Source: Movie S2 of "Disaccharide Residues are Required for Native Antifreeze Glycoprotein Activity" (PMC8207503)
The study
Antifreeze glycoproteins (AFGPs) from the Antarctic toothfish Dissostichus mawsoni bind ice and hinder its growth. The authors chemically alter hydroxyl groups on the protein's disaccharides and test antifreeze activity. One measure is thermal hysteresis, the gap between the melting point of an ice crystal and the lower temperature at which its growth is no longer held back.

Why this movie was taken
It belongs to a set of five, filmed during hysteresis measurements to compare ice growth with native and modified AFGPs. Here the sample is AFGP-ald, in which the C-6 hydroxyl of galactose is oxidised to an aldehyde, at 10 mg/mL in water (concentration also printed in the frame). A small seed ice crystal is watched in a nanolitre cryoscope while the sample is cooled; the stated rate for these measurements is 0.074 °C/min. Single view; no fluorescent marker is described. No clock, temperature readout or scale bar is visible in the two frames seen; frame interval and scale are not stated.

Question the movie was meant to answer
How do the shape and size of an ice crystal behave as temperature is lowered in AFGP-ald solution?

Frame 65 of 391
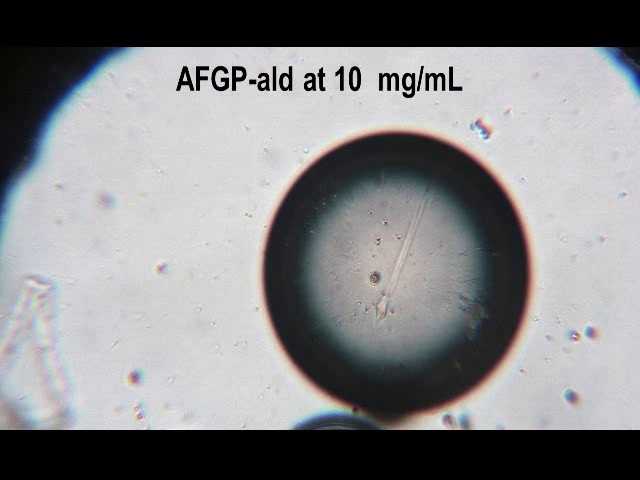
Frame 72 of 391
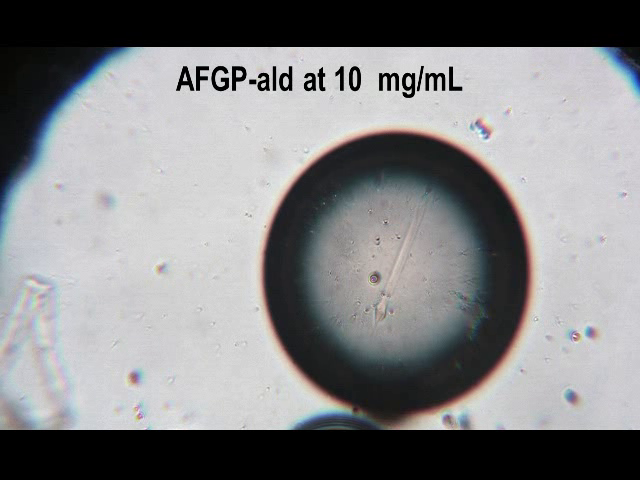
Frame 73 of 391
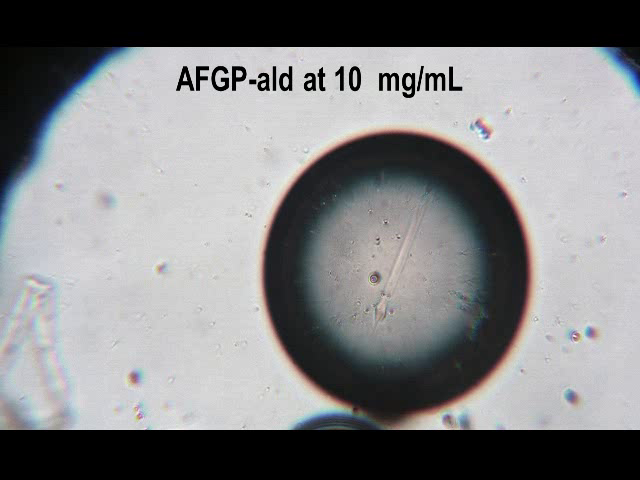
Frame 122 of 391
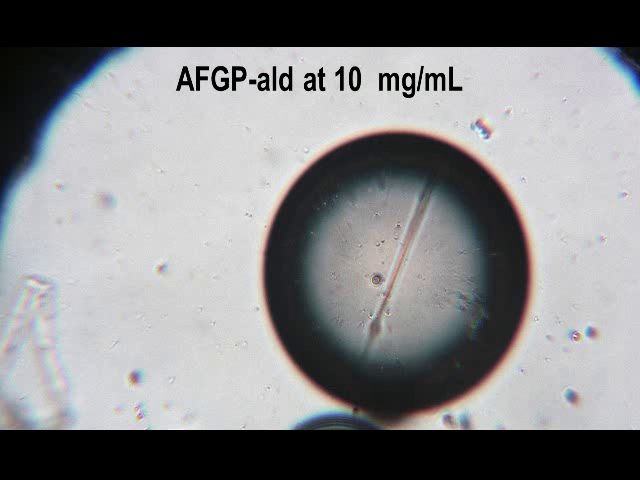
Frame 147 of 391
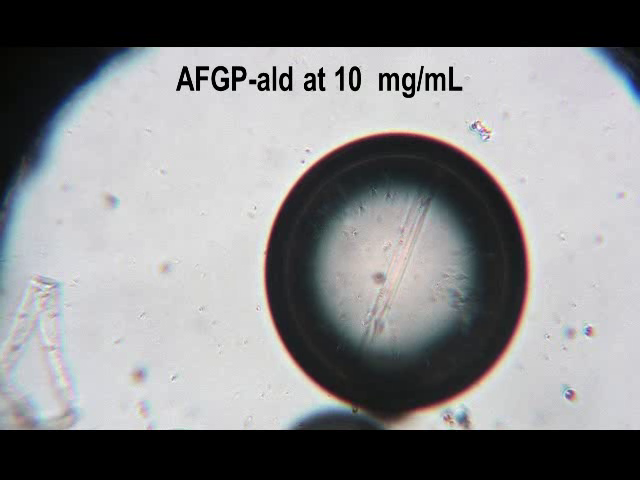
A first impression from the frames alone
Growing ice pushes its own seed backward along the growth axis. Frames: after the needle reaches the rim, the seed's widest part slides away from the needle by a sizeable fraction of its own length, while the round body barely moves. Established: ice adds water at its tips, so an already formed part moves only if the whole crystal is pushed or carried. Inference: the leading tip meets the droplet's surface and further growth there drives the rod back, so growth generates a measurable force. The slide begins long before the outer rim deforms (about frame 174), which suggests the free crystal moves first and the interface yields only after both ends are loaded. Flow or capillary capture of the tip are alternatives. The companion native AFGP movie shows a similar displacement, so this is probably not specific to the aldehyde.

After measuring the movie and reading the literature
Growing ice needle may shove its seed backward
In two of five filmed droplets (weakly in a third) an ice seed slides away from the edge that its first-growing tip heads for, as if ice added at a blocked tip pushed the crystal back, although the contact itself cannot be seen.

A small ice seed sits in a droplet under oil, its growth restrained by antifreeze glycoprotein. When cooling goes too far, thin ice needles shoot from its tips. The claim is that a needle meeting the droplet's edge drives the crystal backward.

First, the limits. Contact is hidden in the dark ring, force cannot be measured, and a test to tell sliding from levelling of a tilted rod was inconclusive. The cause is therefore inferred.

The slide itself is real. In AFGP-ald the seed's waist moves about 21 px between frames 56 and 136, about three quarters of its length. Ice width where the seed had been falls from 7.4 to 1.3 px as the widest point moves away, so the body moved rather than changed shape. Outside marks are fixed to about 0.3 px until frame 112, the round body moves about 3.5 px, and flanking specks 1-4 px. Onset is gradual, with 0.5-1 px already by frame 60, and two automatic trackers gave smaller values because static specks captured them.

Of the four other movies, one repeats it clearly. With native protein the first needle grows to the lower left and the seed goes to the upper right: still until about frame 48, then about 66 px by frame 130. Isoform 8 repeats it weakly: no shift while both tips lengthen, then 6-8 px away from the tip first in trouble, although that tip meets a dark strand before the rim. AFGP-car, whose tips arrive nearly together, stays within about 1 px until lateral growth, after which its tracked waist shifts about 3 px. AFGP-ipp drifts too much to judge.

So three of five crystals move, all away from the edge approached first. That is opposite to a tip being pulled into the interface, and the still period in isoform 8 shows that free growth alone is not enough. In ald and native, the two outlines measured, the droplet elongates only later. A strut pushed from its blocked end fits best, at about even odds; levelling is the main rival, especially in ald, where focus changes. Little force would be needed, so 'measurable force' goes too far.

The source passages, legends and hysteresis figures that I opened describe tips reaching the interface and then thickening, not a slide. Pushing by growth against a wall is familiar physics; what is new is this instance, with one crystal per condition. Side-view filming with tracer beads at known depths would decide.

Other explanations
A. Levelling: a tilted rod pivots about its blocked tip and projection gives most of the slide; about 0.25. For: focus of bar and seed changes in ald, where a stretch of only about 1.1 is needed. Against: native needs about 1.5-1.7 overall; for frames 82-130 it needs about 1.19, and the patch fit rises to 1.19 at frame 98 but ends at 1.00. The fit for frames 48-82 fell to 0.62 with correlations down to 0.46, so it is unreliable. In isoform 8 growth alone gave 1.11 in the still period, so the test does not discriminate there. The method recovered a synthetic 1.06 stretch exactly.
B. Capillary capture pulling the tip outward; about 0.03. It predicts motion toward the first edge; seen in 0 of 3 moving crystals.
C. Flow or drift inside the droplet; about 0.12. For: specks and round body move 1-4 px, and some near the bar more as it widens. Against: the seed passes between flanking specks; their depth is unknown, so this is not strict.
D. Stage, focus or lensing; under 0.03 for frames 60-130. After about 137 lensing matters, and the seed's apparent return should be ignored.
E. Reshaping without motion; about 0.03. Against: local width falls 7.4 to 1.3 px where the seed had been.

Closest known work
Nearest opened: PMC8207503 (source). Same crystals; tips reach the oil interface and lateral growth follows. Left as new: the seed's backward slide and its direction.
PMC3481565 (opened by keyword): ice in about 100 µm droplets in oil with antifreeze proteins; c-axis asymmetry put down to small thermal gradients. May explain why one tip starts first; no pushing in the passages read.
PMC7175324 (opened by keyword): burst from bipyramid tips, including AFGP; no displacement in the passage read.
PMC10937636 (opened by keyword): ice pierces the free surface of a brine film; no back-movement of a free crystal.
PMC4233703 (title and abstract only): hysteresis dynamics.
Established knowledge, not tested here: crystallisation pressure, needle ice extruded from its base, and microtubules pushed back from a wall are the same general kind.

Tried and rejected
Fixed-template tracking of the ald seed failed as contrast changed. Chained 2-D tracking stuck on static specks in ald and lost the native seed after about frame 90. Looking for tips in the dark ring by difference images showed nothing beyond the bright zone. Scale fitting to separate translation from levelling worked on static native and ald frames and a synthetic stretch, but was confounded by specks in ald, growth in isoform 8, and low correlation in early native frames. AFGP-ipp: waist drift about 6 px, but reference particles drift as much or more. Ten searches found no report of the slide; they reach only titles and abstracts in PubMed Central.

